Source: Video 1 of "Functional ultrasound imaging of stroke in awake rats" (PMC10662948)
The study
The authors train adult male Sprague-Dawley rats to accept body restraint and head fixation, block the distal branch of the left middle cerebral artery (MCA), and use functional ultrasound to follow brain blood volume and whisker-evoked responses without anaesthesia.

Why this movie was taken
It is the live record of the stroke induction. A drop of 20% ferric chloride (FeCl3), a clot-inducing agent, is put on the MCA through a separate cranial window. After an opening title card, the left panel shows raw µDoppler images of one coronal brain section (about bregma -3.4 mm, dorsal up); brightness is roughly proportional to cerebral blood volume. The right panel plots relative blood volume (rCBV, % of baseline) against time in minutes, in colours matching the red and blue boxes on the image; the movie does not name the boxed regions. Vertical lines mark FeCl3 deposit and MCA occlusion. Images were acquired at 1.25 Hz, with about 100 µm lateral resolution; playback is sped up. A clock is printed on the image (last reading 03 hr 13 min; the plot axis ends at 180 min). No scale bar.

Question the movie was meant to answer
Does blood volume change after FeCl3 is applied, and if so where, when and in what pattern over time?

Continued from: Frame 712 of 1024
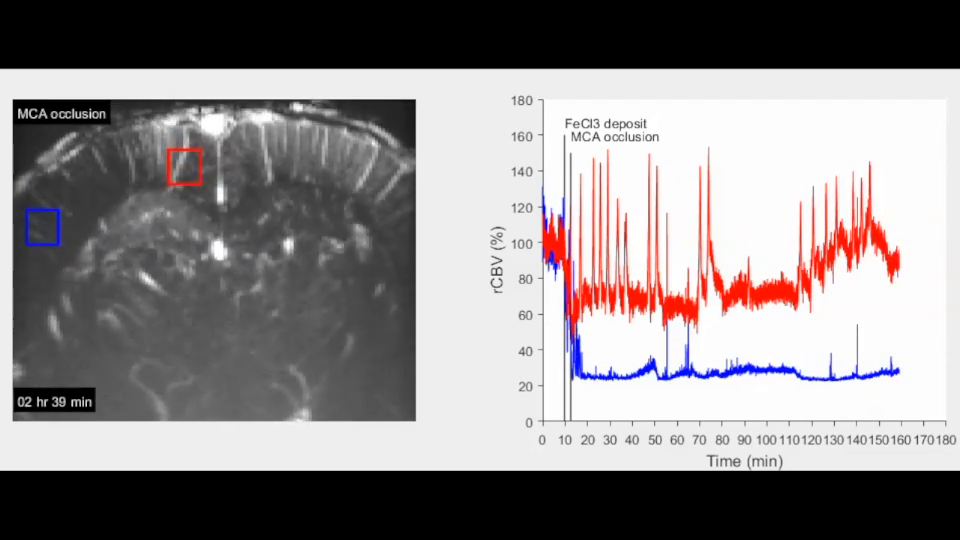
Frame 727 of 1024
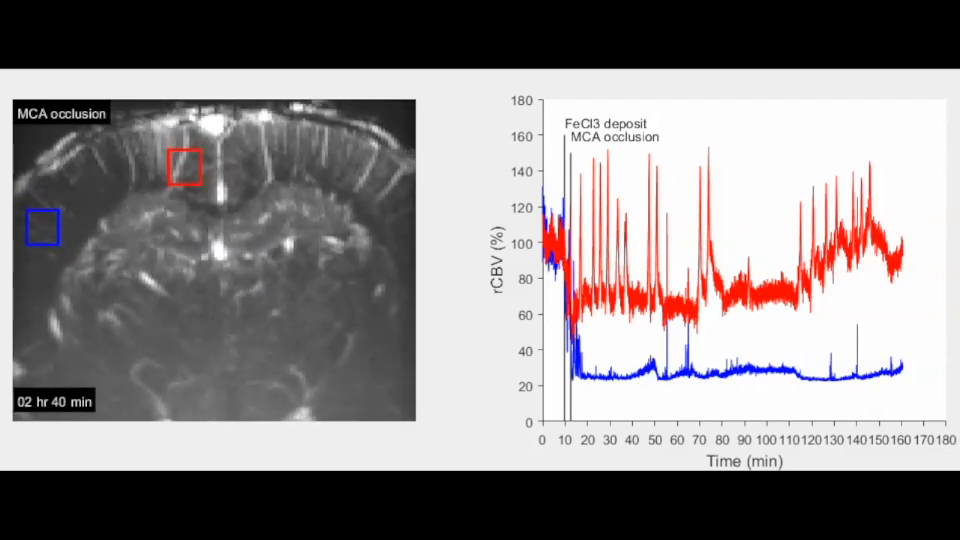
The right hippocampus now rejoins the left, so the hippocampal response is bilateral again, as it was at 154 min. Within little more than a minute, blood signal appears first in its dorsolateral part, then spreads until both hippocampi are similarly full at 160 min, while the left shows no sign of emptying. The large deep vessels hold their positions, so arteriolar dilation is more likely than a plane shift.

This late right-sided filling weakens a purely local left-sided depolarization, which would not be expected to cross the midline easily. Seizure-like activity recruiting the other side through the hippocampal commissure would fit. A shared arousal or blood-pressure change fits less well, because cortex opposite the stroke loses blood between its vessels as the hippocampus beneath it fills. Blood volume alone cannot settle the choice.

Medial rCBV stops falling and turns up to about 90–100%, without a wave-like surge. Lateral rCBV edges to about 32%, perhaps a collateral trickle or small movement, but its penetrating vessels remain essentially silent.

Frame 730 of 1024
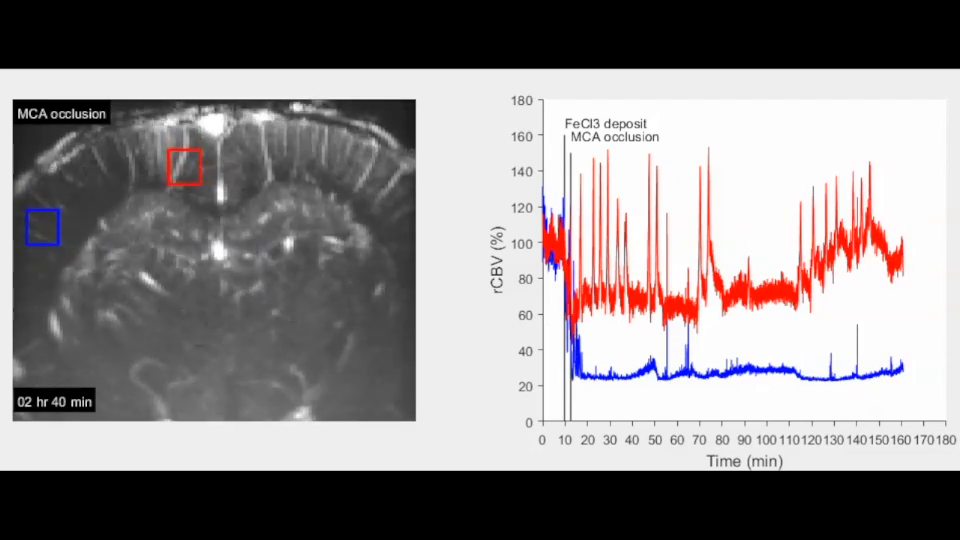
Both hippocampi stay filled with blood over these few seconds, with the clock still at 160 min. The right side has not emptied again, so its dilation outlasts a momentary movement. The interval is too short to separate seizure-like recruitment from shared arousal or a pressure change.

Medial cortex does not share a lasting rise. Its rCBV swings from about 100% back to roughly 80–85%, and the tissue between its penetrating vessels looks no fuller. The upturn I described a moment ago was therefore probably part of its ordinary fluctuation, perhaps from vasomotion or small movements, and not the foot of a new depolarization wave. This slightly weakens a brain-wide pressure rise, which would be expected to lift cortex along with hippocampus, although autoregulation could hide it.

Lateral rCBV stays near 30%, and its penetrating vessels remain silent, so the MCA territory is still ischemic.

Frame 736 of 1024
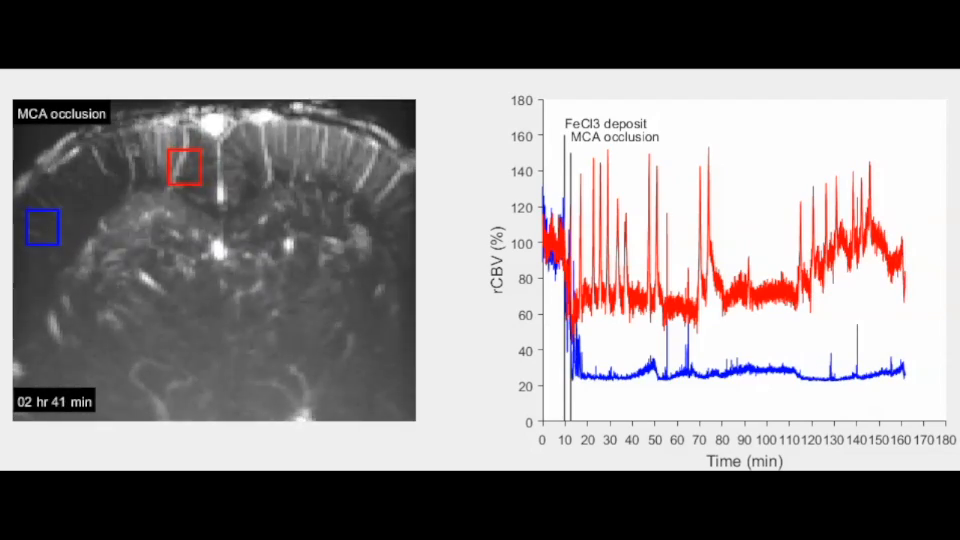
The right hippocampus has given back its extra blood while the left stays full, so the response is one-sided again. During this minute the animal probably moved, because signal flares briefly throughout the brain and overlying tissue. The right side then loses its diffuse signal and keeps mainly separate vessels, while large deep vessels return to their places. The same sequence ran at 154–156 min: both sides full, a body movement, then the right emptying before the left. A repeated sequence of this kind fits seizure-like activity that recruits the right side for a minute or two and persists on the left; a movement-linked arousal remains possible.

Medial rCBV drops to about 85%, with brief troughs near 70%, and lateral rCBV slips from about 32% to 25–26%. Cortex opposite the stroke becomes fuller, not emptier, so a fading systemic rise does not explain these falls. Local constriction, perhaps with a new depolarization, or the movement itself could. The lateral territory remains ischemic.

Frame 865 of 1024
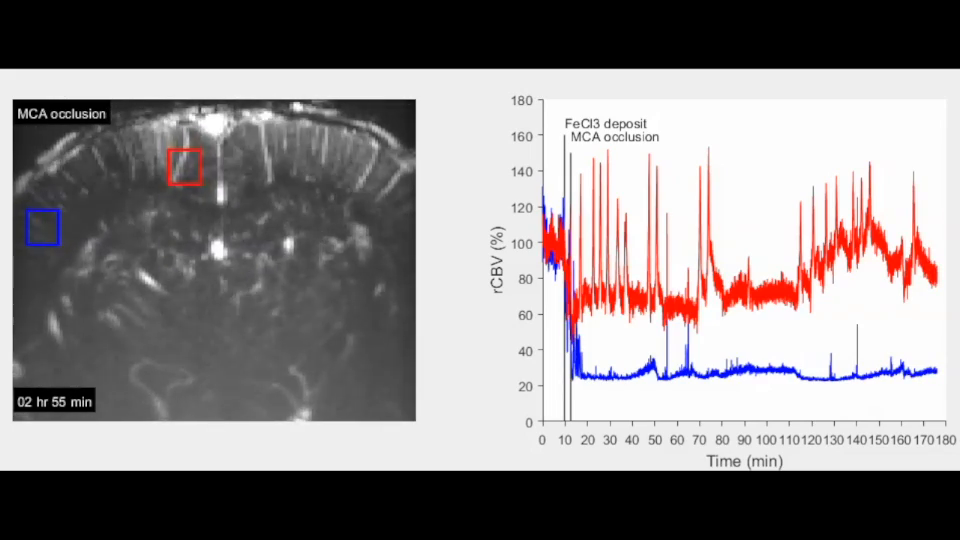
The cortex beside the ischemic zone has fired again, so the wave activity I called ended near 146 min had only paused. Medial rCBV climbs from about 80–90% to about 140% at roughly 166 min; the movie labels it the nineteenth spreading depolarization. Just before the peak, columns at the ischemic edge lose blood while those nearer the midline already brighten. The wave probably moves medially, constricting vessels where supply is poor and dilating them where it is better. Blood volume then drains over about ten minutes to 80–85%. This slow tail resembles the 74 min event and suggests lingering vasodilation while tissue restores its ion gradients.

The left hippocampus empties by 163 min, before the cortical surge, and both hippocampi then stay sparse. This run of fillings therefore lasted under ten minutes from its start at 154 min, and that tissue did not visibly refill when medial cortex surged.

Lateral rCBV creeps from about 25% to 28%, with faint patches above the lateral box. A collateral trickle is possible, but the MCA territory is still ischemic nearly three hours into the recording.

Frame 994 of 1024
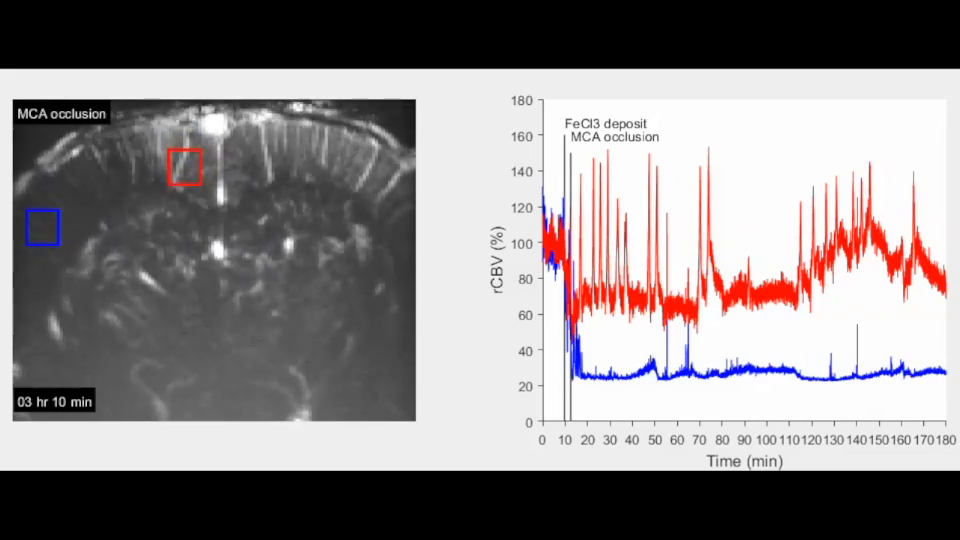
The cortex beside the ischemic zone is settling back to its reduced resting supply. Medial rCBV drains from 80–85% to about 75–78% by 180 min, close to the 70–75% it held before the late cluster of waves, and no new surge interrupts the fall. This supports lingering vasodilation fading after the 166 min event, more than lasting collateral improvement. Why the resting level remains below baseline is unresolved. Reduced inflow and persistent arteriolar constriction both fit, but the matching cortex opposite the stroke has also faded well below its starting level, so a slow systemic or imaging change probably accounts for part of it.

The plot ends at 180 min, so the last ten minutes rest on the images alone. Left dorsal cortex shows no obvious wave-like filling there, both hippocampi stay sparse, and the perfused edge stays in place, so the ischemic zone has not visibly spread or shrunk.

Lateral rCBV ends near 27–28%, and its penetrating vessels remain silent at 190 min. The MCA territory has therefore shown no effective reperfusion for nearly three hours, but lost blood signal alone cannot say how much tissue has died.

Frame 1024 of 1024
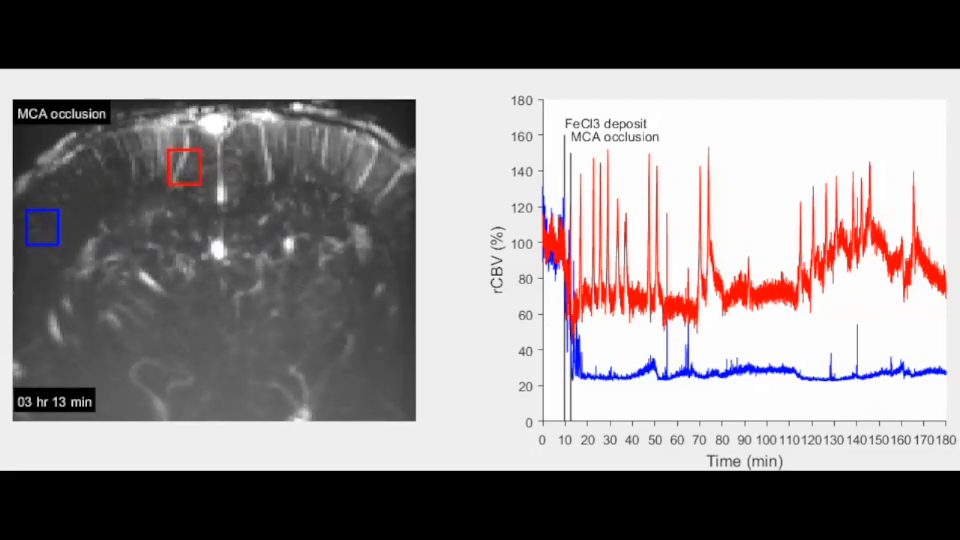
The cortex beside the ischemic zone was not done settling: it is crossed by one more wave at 190 min, which the movie labels the twentieth spreading depolarization. Columns at the ischemic edge first lose blood, then within about half a minute the cortex nearer the midline fills between its penetrating vessels, while the opposite cortex does not; by 191 min the extra signal is fading. The label count matches the 19 events already noted through 166 min, including the doubtful one at 55 min, so none was probably missed in between.

The plot has ended, so this wave's percentage is unknown, but its brightening is similar to the 166 min wave, so arterioles there can evidently still dilate three hours after occlusion. Persistent energy stress at the border probably keeps triggering waves, at irregular intervals.

The lateral penetrating vessels stay silent to 193 min and the perfused edge holds. FeCl3 thus produced a lasting, regional loss of blood volume within minutes, with recurrent waves that drain the border and fill the cortex beyond it. Whether those waves enlarge the injury cannot be read from blood volume.

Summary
Cortical columns depend on penetrating vessels fed by surface arteries. During the first ten minutes, both measured regions held a fluctuating blood volume near 100%. FeCl3 reached the MCA at about 10 min, and by 13 min the left lateral penetrating vessels had nearly all fallen silent, probably because a clot sealed the lumen. Lateral rCBV settled near 24%, perhaps the measurement floor. Dorsolateral columns partly refilled from 14 min, then lost their blood again between about 27 and 32 min, so the ischemic zone grew. Despite small creeps to about 35%, no effective reperfusion appeared by 193 min.

Neighbouring medial cortex, probably fed by another artery, settled at roughly 60–75%; matching opposite cortex also faded, so part of that fall is not stroke-specific. Brief surges, mostly to 115–150%, crossed it at irregular intervals: several from 17–51 min, a pair at 70 and 74 min, a cluster from 115–146 min, and one at 166 min. The movie labels these spreading depolarizations and counts a twentieth at 190 min. In many, columns at the ischemic edge lost blood just before medial cortex filled. Between late waves, medial rCBV neared 100%, then fell to about 75–78% by 180 min.

From about 52 min, both hippocampi also filled in repeated bouts, and between bouts held less blood than before.

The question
Yes: blood volume changes in three patterns. Left lateral cortex loses its signal within about three minutes of FeCl3 and stays near 24–35% apart from momentary spikes (frames 154–163, 298, 1024). Neighbouring cortex shows recurrent waves, with brief loss at the ischemic edge and a surge nearer the midline (frames 241, 391, 583, 865, 1024). The hippocampi, outside the MCA territory, fill and empty repeatedly (frames 298, 394, 583, 712–736). The opposite cortex and deep vessels remain perfused, though opposite cortex slowly fades.

The movie answers where, when and in what pattern clearly for this animal and section. It answers only partly overall: one plane cannot give the full extent or the waves' origin, the section shifted at the FeCl3 deposit so percentages of baseline are approximate, the plot stops at 180 min, and blood volume shows neither electrical depolarization nor tissue death.

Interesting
1. Hippocampal bouts: both hippocampi filled at about 53, 63–65, 73, 81–94, 127, 137–141 and 154–162 min. The left usually led by up to a minute or so, and body movement accompanied several bouts. After the first, hippocampal blood volume dropped by roughly a quarter and did not recover. Seizures are reported after MCA occlusion in rats (PMC7812510), and seizures can leave hypoperfusion lasting over an hour (PMC5154758), so seizure-like activity fits best. REM sleep, which raises blood volume most in hippocampus (PMC9705305), or hippocampal depolarization remain possible. The filling is certain, the cause a guess. Bilateral hippocampal electrodes with motion and muscle recording would test it.

2. Waves and starved vessels: border columns dimmed just before many medial surges, and the faint lateral trickle disappeared around paired waves at 47–51 and 115–121 min. In ischemic tissue, depolarization can reduce flow rather than raise it (PMC9259535), but failing collaterals may also trigger waves. The border dimming is repeated and fairly certain; the causal direction is open. Evoking or blocking waves while imaging collateral flow would establish order.

3. Lingering blood volume: after 74, 146 and 166 min, medial rCBV drained over several minutes, unlike after most early surges. Slower ion recovery or persistent vasodilator signals could explain this. The slow decay is clear, the mechanism a guess. Combined potassium, oxygen and flow recordings, with vasodilator pathways blocked, would test it.

